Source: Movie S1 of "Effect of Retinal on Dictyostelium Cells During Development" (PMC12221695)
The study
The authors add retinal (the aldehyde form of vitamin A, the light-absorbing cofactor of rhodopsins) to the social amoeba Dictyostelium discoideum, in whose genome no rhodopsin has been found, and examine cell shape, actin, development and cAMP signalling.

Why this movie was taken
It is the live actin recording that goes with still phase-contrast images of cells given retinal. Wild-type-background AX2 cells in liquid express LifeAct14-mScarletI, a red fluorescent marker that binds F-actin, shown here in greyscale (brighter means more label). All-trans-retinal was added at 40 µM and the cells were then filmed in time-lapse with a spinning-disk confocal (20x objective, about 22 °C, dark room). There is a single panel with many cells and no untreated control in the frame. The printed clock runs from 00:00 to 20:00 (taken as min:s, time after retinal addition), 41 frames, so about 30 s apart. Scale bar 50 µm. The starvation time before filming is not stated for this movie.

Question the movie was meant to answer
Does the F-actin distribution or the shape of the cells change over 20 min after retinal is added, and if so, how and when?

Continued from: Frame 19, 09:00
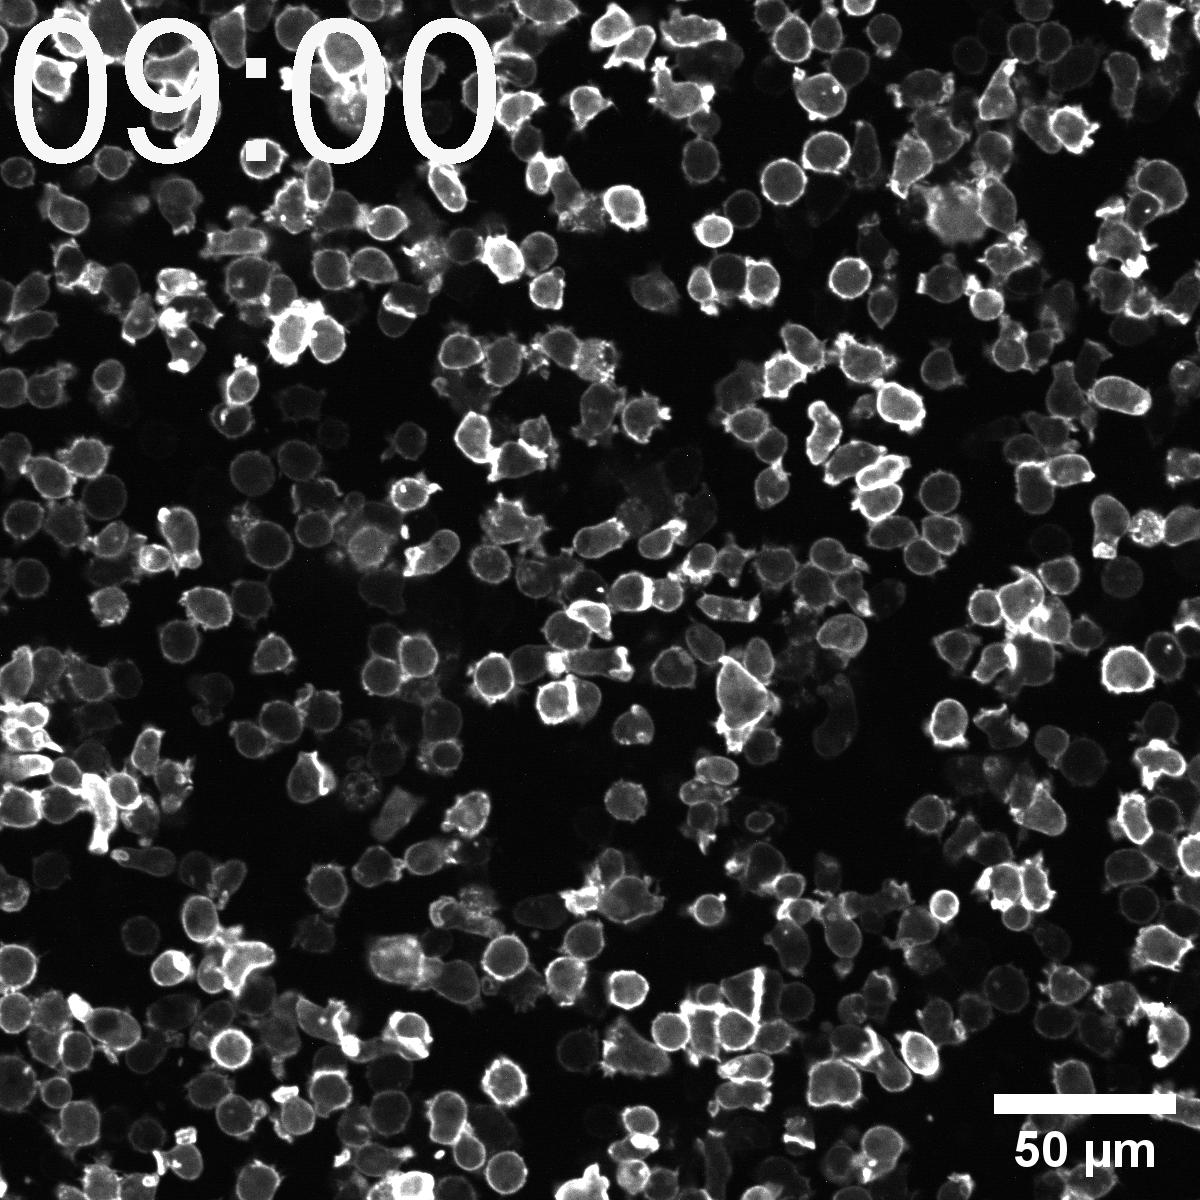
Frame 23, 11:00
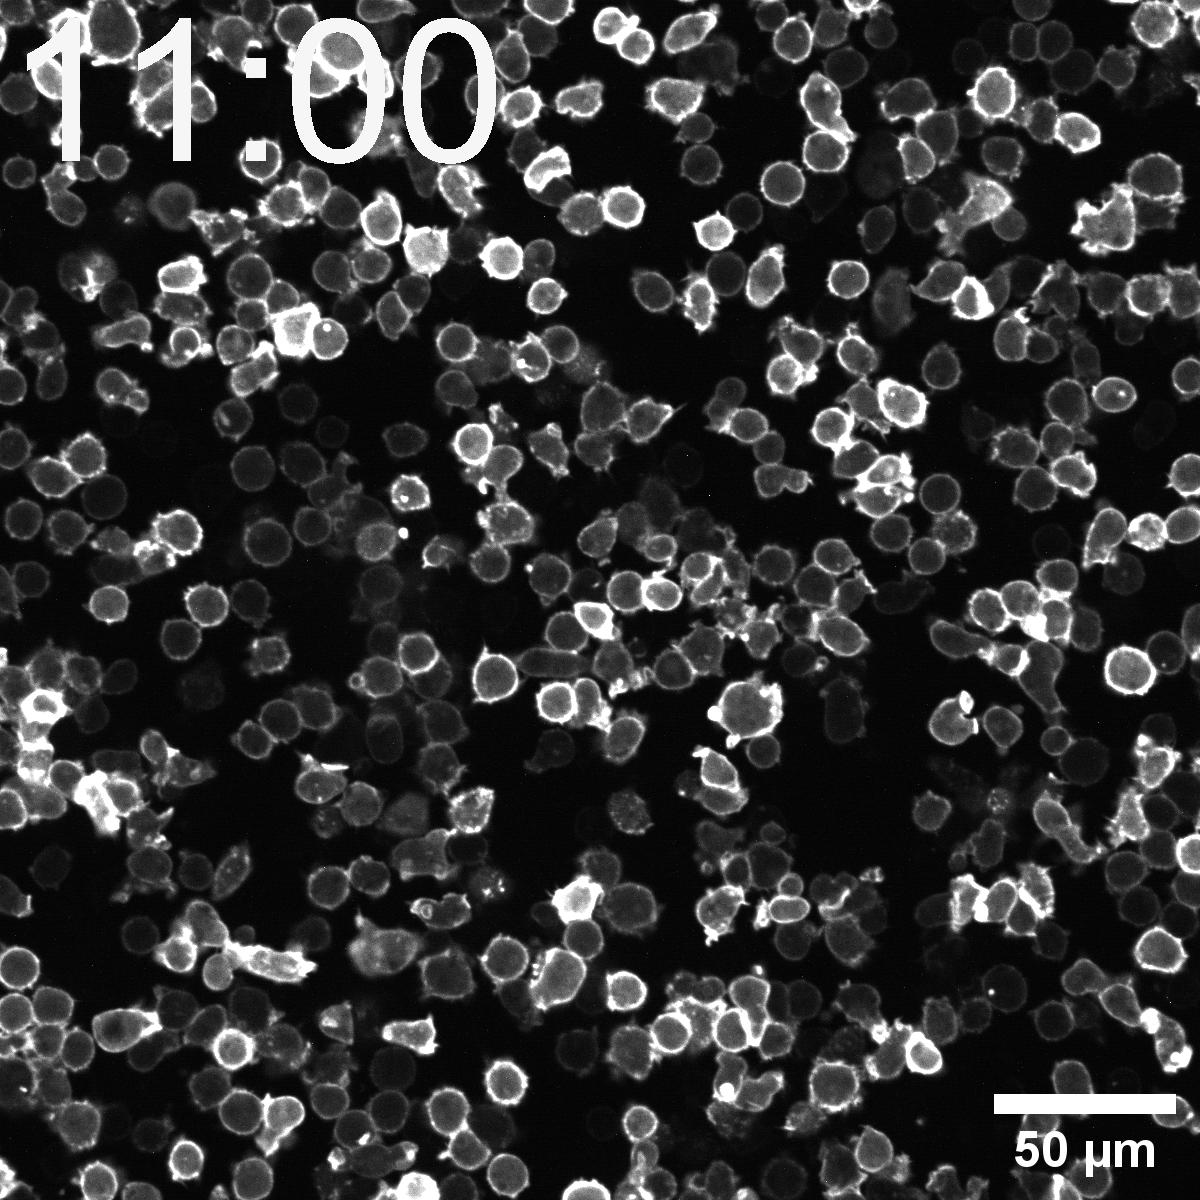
Rounding and slowing go on spreading through the population, but rounding proves reversible in single cells, so it is not a one-way cortical shutdown. About a third of the amoebae now have near-circular outlines, many with thin, continuous F-actin rims, and the typical shift is down to about 0.6 µm in 30 s. The large triangular cell shortens, carries dense patches on opposite sides at 10:30, and is round with small edge ruffles by 11:00. The long F-actin band in the clump shortens and is gone by then. Yet two small, smooth round cells build jagged F-actin edges from 09:30, and another cell forms a notched, cup-like patch while its body rounds. Local assembly, probably Arp2/3-driven, therefore persists under a cortex that increasingly favours a compact shape. What it no longer does in most cells is carry them forward.

Two broad, diffuse cells regain defined F-actin edges, which fits flattening or height changes in such cells. Another rimmed cell becomes a dim disc with F-actin spots by 09:30 and is still spotted at 10:30; the optical section may graze its cortex, though rim breakdown remains possible.

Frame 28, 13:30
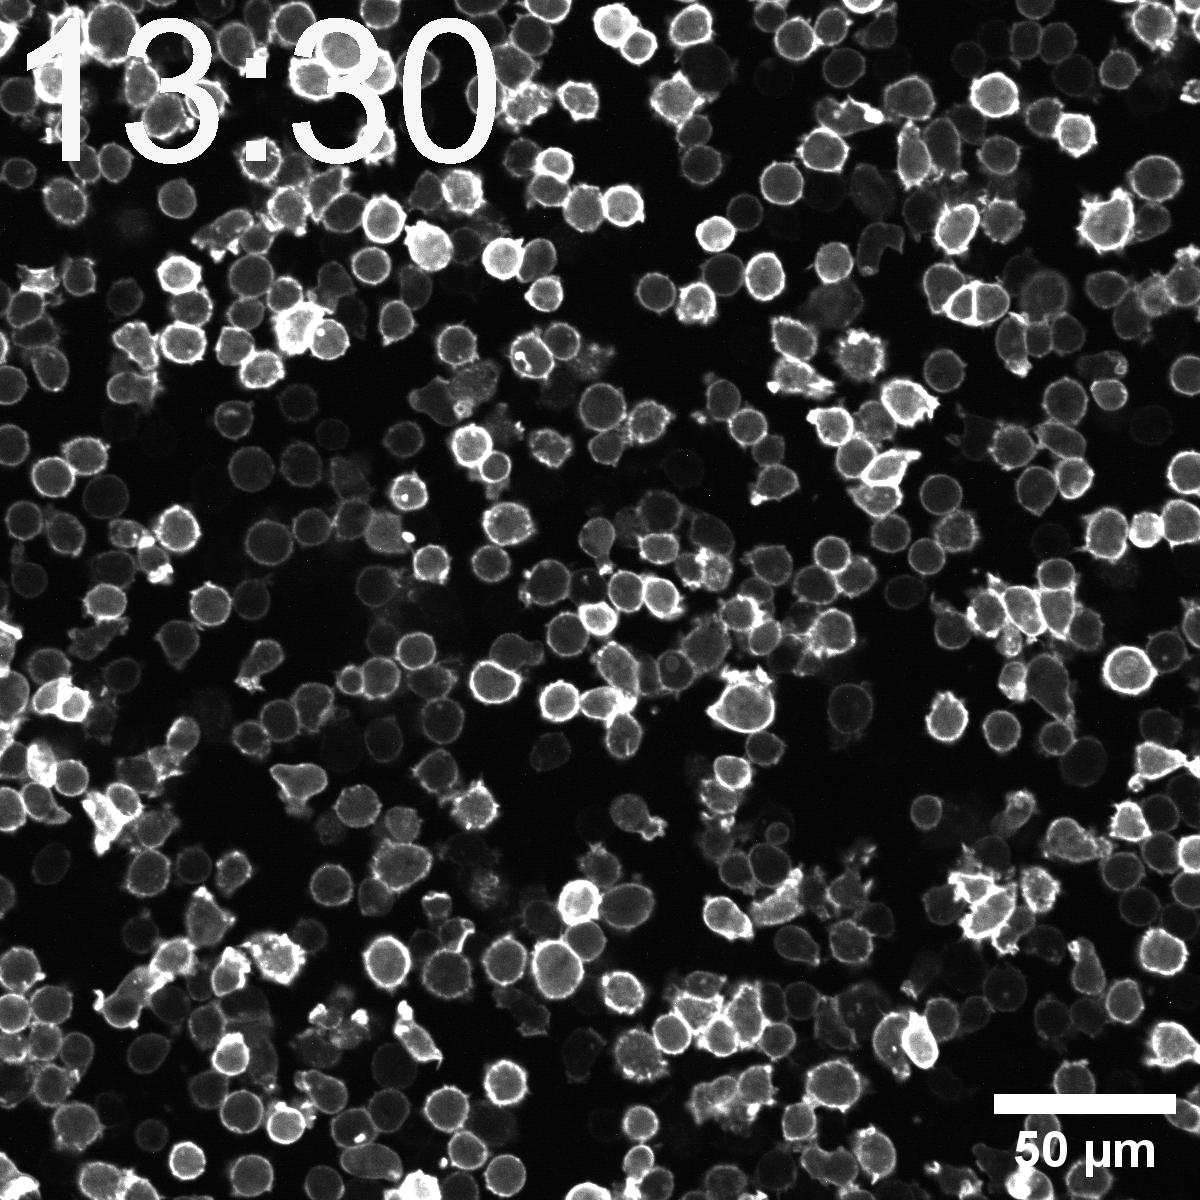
The population shifts further toward compact, nearly stationary cells, but the amoebae still build large protrusions, so actin assembly has not shut down by 13:30. About half are now near-circular, and the typical shift over 30 s is about 0.45 µm, a fifth of the early value. A long, densely labelled cell shortens within about a minute and stays round, yet its margin remains spiky. The large jagged cell also draws in to a rounder body while keeping its spikes. Losing polarity therefore does not require losing cortical projections, which fits contraction dominating over directed protrusion.

One cell shows the local machinery running through a sequence: its flat F-actin edge becomes a forked projection by 12:30, the fork looks like a small ring at 13:00, and the cell is smooth and pear-shaped at 13:30. This is probably a macropinocytic cup closing or collapsing, though uptake cannot be seen.

A broad, diffuse cell rounds from 11:30 and gains a sharp, continuous rim by 13:30, as expected of a flattened cell drawing up. The spotted disc also regains an outlined rim by 12:00 and then puts out a ruffled tuft at one edge by 13:30, so its cortex had not broken down; a grazing optical section probably made the spots.

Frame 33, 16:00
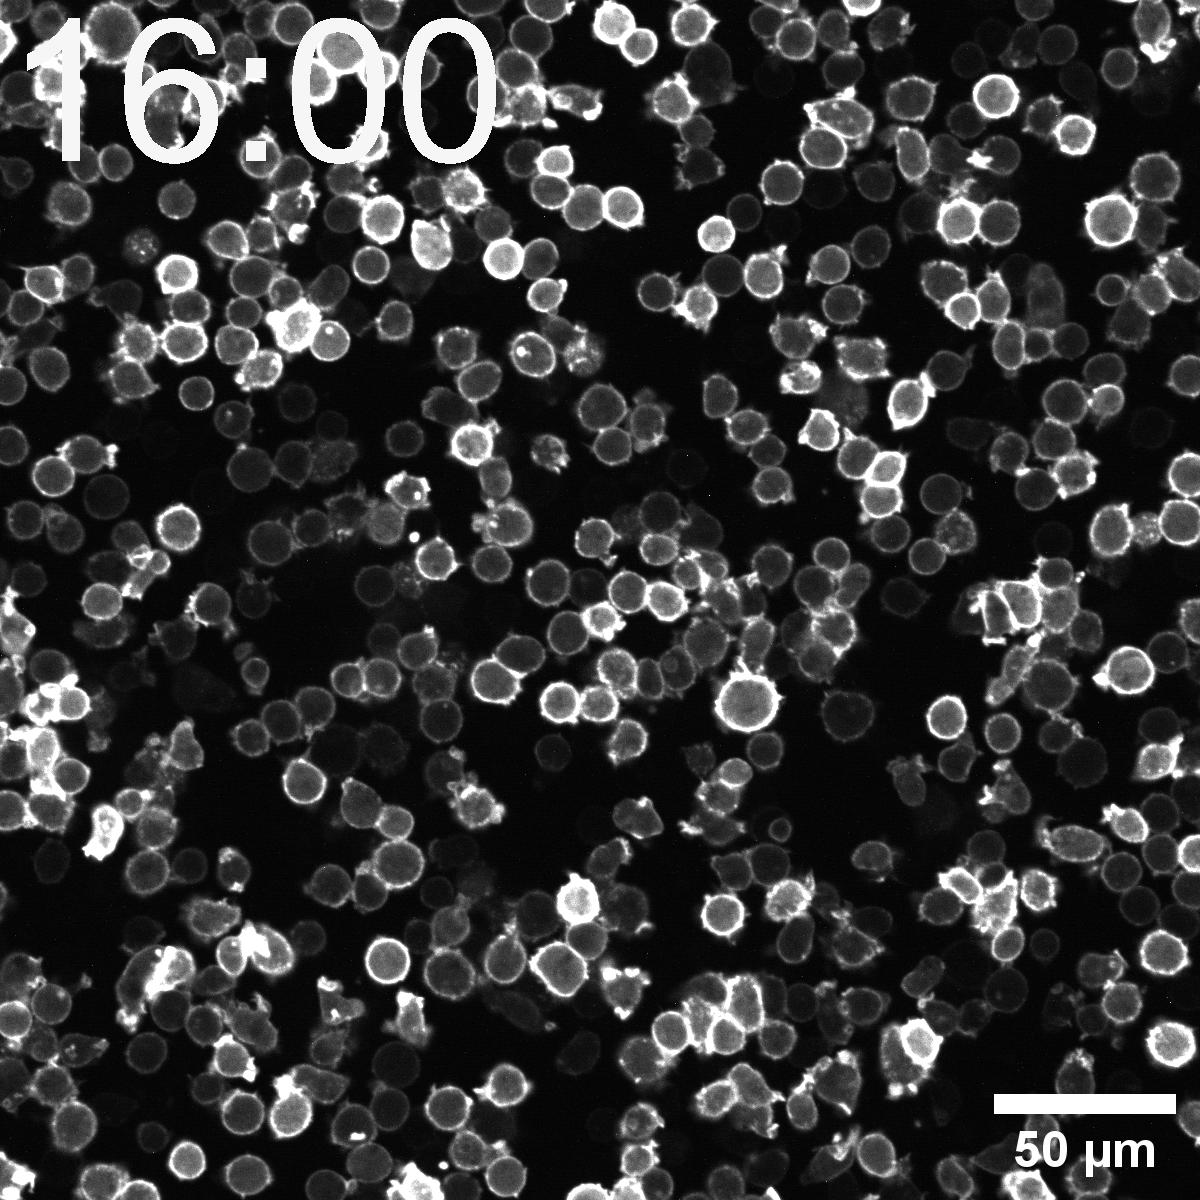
The population reaches its roundest and stillest state at about 14:00 to 15:00, when a little over half of the amoebae are near-circular and the typical cell shifts only about 0.3 µm in 30 s. F-actin assembly is mostly confined to small sites on round bodies. A pear-shaped cell draws in most of its point by 14:30 and becomes a sphere with an even rim. A large cell with a dense, jagged cap loses most of it by 15:00, leaving a round body with short spikes, and another big spiky cell becomes nearly smooth by 16:00. Cortical tension is probably restoring a round shape once local assembly stops sustaining a protrusion.

The assembly machinery still works, and by 16:00 the near-circular share has slipped to about 40%: several round cells carry new jagged tufts, one angular cell forms a horned, concave F-actin edge at 15:30, and a strongly labelled elongated cell never rounds. In other work, cycloheximide-treated amoebae are also round and motionless yet polymerise actin normally in response to cAMP (PMC1368985), so a stationary sphere need not have a failed cytoskeleton. In one touching pair, a dense F-actin patch persists near the contact while the ragged partner smooths to an oval, perhaps through local adhesion or an overlapping protrusion. Without an untreated control, retinal remains only a possible cause.

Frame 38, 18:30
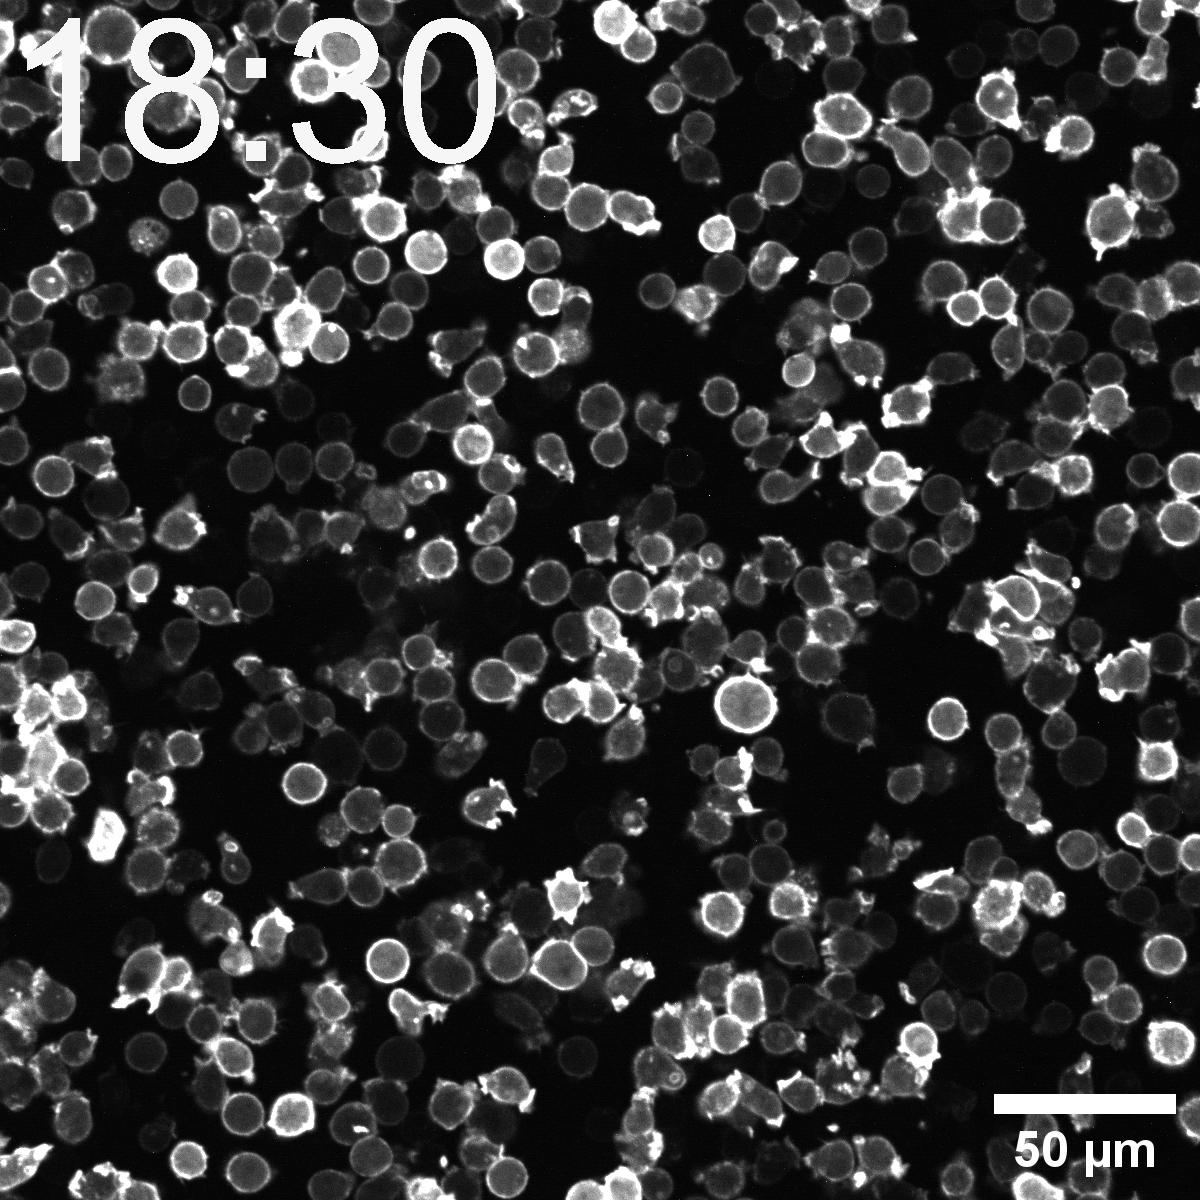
Some of the rounded amoebae now break symmetry again, so the drift toward compact shapes has partly reversed, but they do so almost on the spot. Near-circular cells fall to about a third by 18:30, while the typical shift stays near 0.4 µm in 30 s, far below the early crawling. A cell that has been a smooth sphere with an even rim stays round through 17:30, then turns angular with dense F-actin corners by 18:30. Another sprouts spikes from 17:00 and ends elongated with ragged ends. Others build horned or concave edges, and one oval cell curves around a dense F-actin crescent by 18:00 and is bean-shaped 30 s later. Assembly has probably become concentrated enough to push against cortical tension, through pseudopods or macropinocytic cups. That it deforms cells without carrying them suggests that protrusions are not sustained in one direction or do not grip the surface.

The cells are not synchronised, unlike in the first minute. A brightly labelled ragged cell becomes smooth and round by 17:30, and the largest sphere loses its spikes. Recovery, a slow cycle and fading of retinal's effect, if it had one, all remain possible without a control.

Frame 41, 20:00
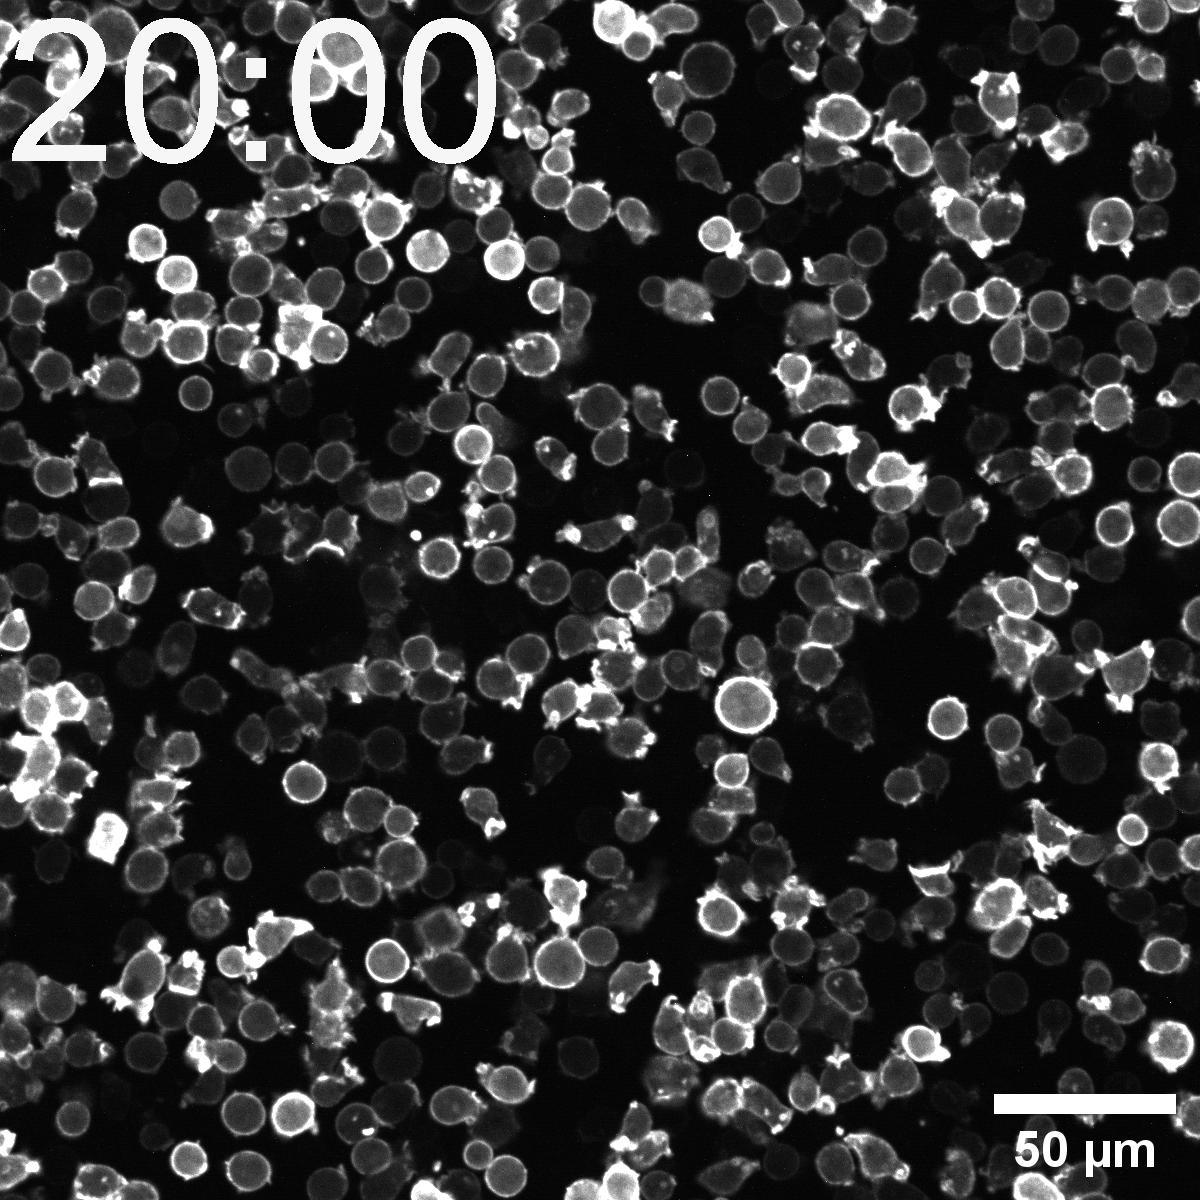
The amoebae end the recording still breaking symmetry locally, so repolarisation continues without becoming universal, and crawling has not returned. In a row of three touching cells, fairly smooth margins turn jagged, and one cell has dense patches on two sides at 19:30, then a thick concave F-actin arc at 20:00. A spiky cell builds a flat band against a dim round neighbour by 19:00 and keeps it, perhaps because contact sustains assembly there, as in an attempted phagocytic cup, though no engulfment follows. An angular cell stretches out with a dense end, while a jagged one smooths to an oval and several spheres barely change.

A dim, spotted disc becomes a bright, even-rimmed sphere between 19:30 and 20:00. A cortex grazed by the optical section and then cut through its middle explains this better than the sudden building of a rim.

Overall, shape and F-actin distribution shift repeatedly over 20 min, without lasting cortical failure across the population. The first-minute response was shared and synchronous. The later slowing was gradual but also spread across the whole field, and the typical shift is still only about 0.5 µm in 30 s at the end, against 2 µm at first. Attributing either phase to retinal needs a control.

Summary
Dictyostelium amoebae keep their shape through a balance: local F-actin assembly pushes out pseudopods, cups and spikes, while cortical tension, largely from myosin II, pulls the cell round. At 00:00 most cells were angular and spiky, with F-actin concentrated at corners and edges. By 00:30 many had rounded together and formed a brighter, more continuous rim. They broke symmetry again from 01:00, and by 02:30 were as elongated as at the start, many with F-actin caps.

Until about 06:00 each cell crawled and remodelled on its own schedule, shifting about 2 µm every 30 s and dismantling patches within about a minute. Then the whole population gradually slowed, to 0.9 µm per 30 s by 09:00 and 0.3 µm by 15:00. Slowing and a more even rim came first; rounding followed, from about a tenth of cells near-circular at 07:30 to a quarter at 09:00 and just over half at 14:00 to 15:00. Directed assembly probably weakened while the contractile cortex persisted. From about 16:00 to 20:00 some cells formed corners, caps and concave arcs again, but almost on the spot, and crawling did not return. Assembly never stopped across the population.

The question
The movie answers it partly. Shape, F-actin distribution and movement all change after retinal addition. A brief shared rounding appears by 00:30 and is over by 02:30. A slower, unsynchronised shift then leads from crawling, angular cells with patchy F-actin (until 06:00) to nearly stationary, often round cells with even rims, most widespread at 14:00 to 15:00. By 20:00 near-circular cells are down to about 30%, while movement stays at about a quarter of its early value. F-actin moves toward the rim and shows no general loss, though one optical section cannot give the total amount. The movie cannot show that retinal is the cause: it has no untreated or solvent control and no recording before addition, and disturbance from addition or light exposure could contribute.

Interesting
First, the response has two phases, a shared one within 30 s and a slow one over minutes, which may have different causes. I am confident of the slow phase; the fast one rests on a single, less sharp opening frame, although its reversal is clear. Hyperosmotic stress also rounds these cells with F-actin in a cortical shell, and DIF-1 or cAMP does so for a minute or two (PMC3315007). Solvent-only addition, retinol, and mutants lacking cAMP receptors or Gβ would separate shear, the aldehyde and cAMP-type signalling.

Second, crawling and actin assembly come apart. Late cells make tufts, caps and arcs yet barely move. Cycloheximide-treated amoebae are likewise round and motionless but still polymerise actin to cAMP (PMC1368985). Retinal might act on polarity, adhesion or membrane supply rather than on actin itself; this is a guess. Adhesion imaging, a PIP3 reporter and a cAMP challenge of the rounded cells would test it.

Third, cells differ. A few spheres keep nearly the same place and smooth rim from 09:00 to 20:00, but most round cells change shape again, and some hold flat F-actin bands against neighbours, such as the long band at 09:00 and one from 19:00 to 20:00. I am only moderately sure that contact sustains these bands. Single-cell tracking over several doses, and three-dimensional imaging with adhesion mutants, could explain the differences.

